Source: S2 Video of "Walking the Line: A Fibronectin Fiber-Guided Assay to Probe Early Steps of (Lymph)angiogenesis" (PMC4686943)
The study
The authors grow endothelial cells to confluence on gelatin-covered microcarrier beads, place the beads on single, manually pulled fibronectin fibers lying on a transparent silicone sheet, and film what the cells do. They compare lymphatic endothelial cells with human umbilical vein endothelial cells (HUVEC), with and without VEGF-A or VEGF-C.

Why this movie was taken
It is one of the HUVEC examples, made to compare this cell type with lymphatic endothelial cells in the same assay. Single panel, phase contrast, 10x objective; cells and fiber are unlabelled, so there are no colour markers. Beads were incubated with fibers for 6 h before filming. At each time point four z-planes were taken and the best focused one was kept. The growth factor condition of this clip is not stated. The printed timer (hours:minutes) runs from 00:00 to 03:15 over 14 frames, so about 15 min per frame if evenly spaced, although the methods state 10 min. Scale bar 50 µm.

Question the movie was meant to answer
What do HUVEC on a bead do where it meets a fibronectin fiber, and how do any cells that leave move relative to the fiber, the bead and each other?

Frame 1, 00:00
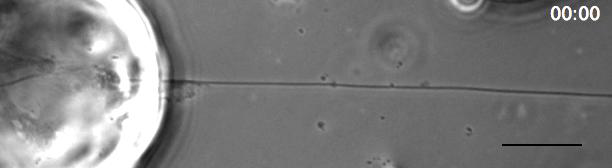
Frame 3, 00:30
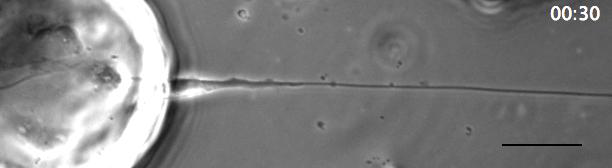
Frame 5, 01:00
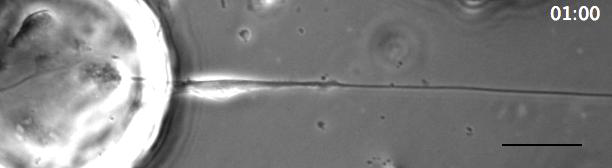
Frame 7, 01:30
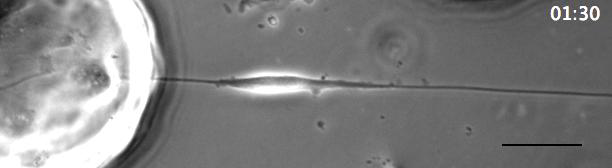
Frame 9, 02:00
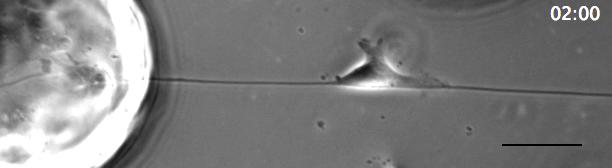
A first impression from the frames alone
The bead moves in two separate phases, the first timed to the cell's detachment. Seen: the bead margin holds or creeps forward a few micrometres while the HUVEC is leaving (00:00-01:00). It jumps back by very roughly 5-9 µm between 01:00 and 01:15, the interval in which the rear clears the bead. The following steps get smaller until about 02:15. From about 02:30 it retreats again, in larger steps, when the cell is about 190 µm away. Specks on the silicone stay put, so this is not stage drift. Inference: the first phase looks like relaxation after a cell-bead tether is lost, and the second has another driver, such as traction by remaining cells or rolling. My earlier notes treated the retreat as one process and played down lost tension because of its late part. Splitting it revives tension release for the first part. There is only one event, and the bead edge is blurred by refraction.

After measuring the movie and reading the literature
Beads sometimes slip back when cells let go
A bead coated with blood-vessel cells stepped back a few micrometres in the same 15 minutes that a departing cell broke free; a second bead did so at 6 of 6 such breaks, but two further beads did so at only 3 of 9, so the link is not general.

Said first: the causal tests (blind scoring over many beads, cutting the link, blocking contraction, cell-free beads) could not be run, and the recurrence test failed on two of three other beads.

The question is whether a bead coated with endothelial cells reacts when one cell walks off it. In this movie it moves in two bouts. Against specks that stay within a pixel, landmarks inside the bead hover for the first hour, step back 4.1-4.4 µm between 01:00 and 01:15, slow to a halt by about 02:15-02:30, and then retreat 8.6, 7.4 and 3.9 µm. The margin gives a 6.2 µm step at the same moment. The cell's rear is still linked to the bead at 01:00, with bare fiber between them at 01:15. So the observation holds. But the later steps are larger than the one at detachment, and part of the margin's motion is sideways, so rolling or reshaping is probably involved.

One coincidence proves little, because beads in this assay rock all the time: in four other clips they move a median 1.0-2.0 µm per frame, sometimes over 4 µm. In S3, all 6 of 6 intervals in which a cell or thin process lost contact with the bead show a backward step, including the four largest retreats of 72. Changing ambiguous events keeps p at 0.014-0.042. The bead crept forward while one cell climbed out, and a retreat of 7.7 µm accompanied loss of a mere thin process, which argues against a kick from the cell body.

The other two beads speak against a rule. S5 gives 2 of 5 backward and S8 1 of 4; pooled p is 0.59. Two of those are striking, an oblique tether lost in S5 and a returning cell in S8, but most exits did nothing. Over all four clips 10 of 16 steps are backward, 7 of them by 2.8 µm or more. Sizeable retreats also happen with no listed release (S8 frames 20 and 43; S2's second phase). My events were not scored blind, and frames are 15 min apart.

What is seen is timing on two beads. Tension and recoil are inferred. I put release as a contributor to the first step at about 55%, chance rocking at about 33%. The second phase is unexplained, with the left side out of frame.

The source paper says cells sever their bead contacts but, in the text, Fig 3 and captions examined, reports no bead motion. Tension loss at rear release is ordinary mechanics. Carrier-bead recoil was not found in abstracts. It is a modest, testable lead.

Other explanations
1) Chance overlap with rocking by other attached cells, about 33% for the S2 step. For: beads wander in all four tracked clips (median step 1.0-2.0 µm per frame; steps of 4 µm or more in 0.9-13.9% of intervals); S2's late steps are larger without visible release; S5 and S8 show no pairing. Against: 6 of 6 in S3, including its 4 largest retreats.
2) The departing cell pushes the bead back, or one contraction moves both, about 8%. For: 15-min sampling cannot order events. Against: the S3 bead advanced during one emergence, and two retreats accompany loss of only a thin process.
3) Optical change of the margin (cell body gone, other z-plane), about 3% as full explanation. For: the margin does change shape and z-planes were selected. Against: interior landmarks move 4.1-4.4 µm while specks stay sharp and still.
4) Stage drift: excluded.
5) Second phase: other cells' traction, rolling, or an event on the left outside the crop. Cannot be decided. A direct effect of the departed cell is unlikely, but force through the fiber is not excluded.

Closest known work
Nearest paper opened: PMC4686943, the source; same assay and clip, reports that cells sever bead contacts and infers cell-cell pulling. Left as new: measured bead steps and their pairing with releases on S2 (1 of 1) and S3 (6 of 6), not on S5/S8 (3 of 9).
Abstract only, not opened: PMC6946139 (sprout protrusion and retraction with surrounding matrix displacement; gel, no carrier bead); PMC4763258 (tip-cell and matrix mechanics); PMC6364505 (amoebae carry attached microparticles); PMC7490296 (review of forces in migrating neurons).
That rear release drops tension is established knowledge. No paper found on carrier-bead recoil at cell exit, but the search covers titles and abstracts only, and no nearby paper beyond the source was read in full.

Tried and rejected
Stage drift and gross focus change: rejected. Free-radius circle fits: unstable radius (119-157 px), replaced by fixed radius and landmarks. Patch-grid tracking: corrupted by moving cells, not used for numbers. Landmarks at left and top margin discarded. S8 frame 7 duplicates frame 1, so S8 steps around it are unusable. S1 circle fit has sudden y jumps that look like fit switching; used only as a rough base rate, with median inflated. A general rule that every release makes a bead recoil: rejected, 10 of 16 backward overall and 3 of 9 in S5 and S8.

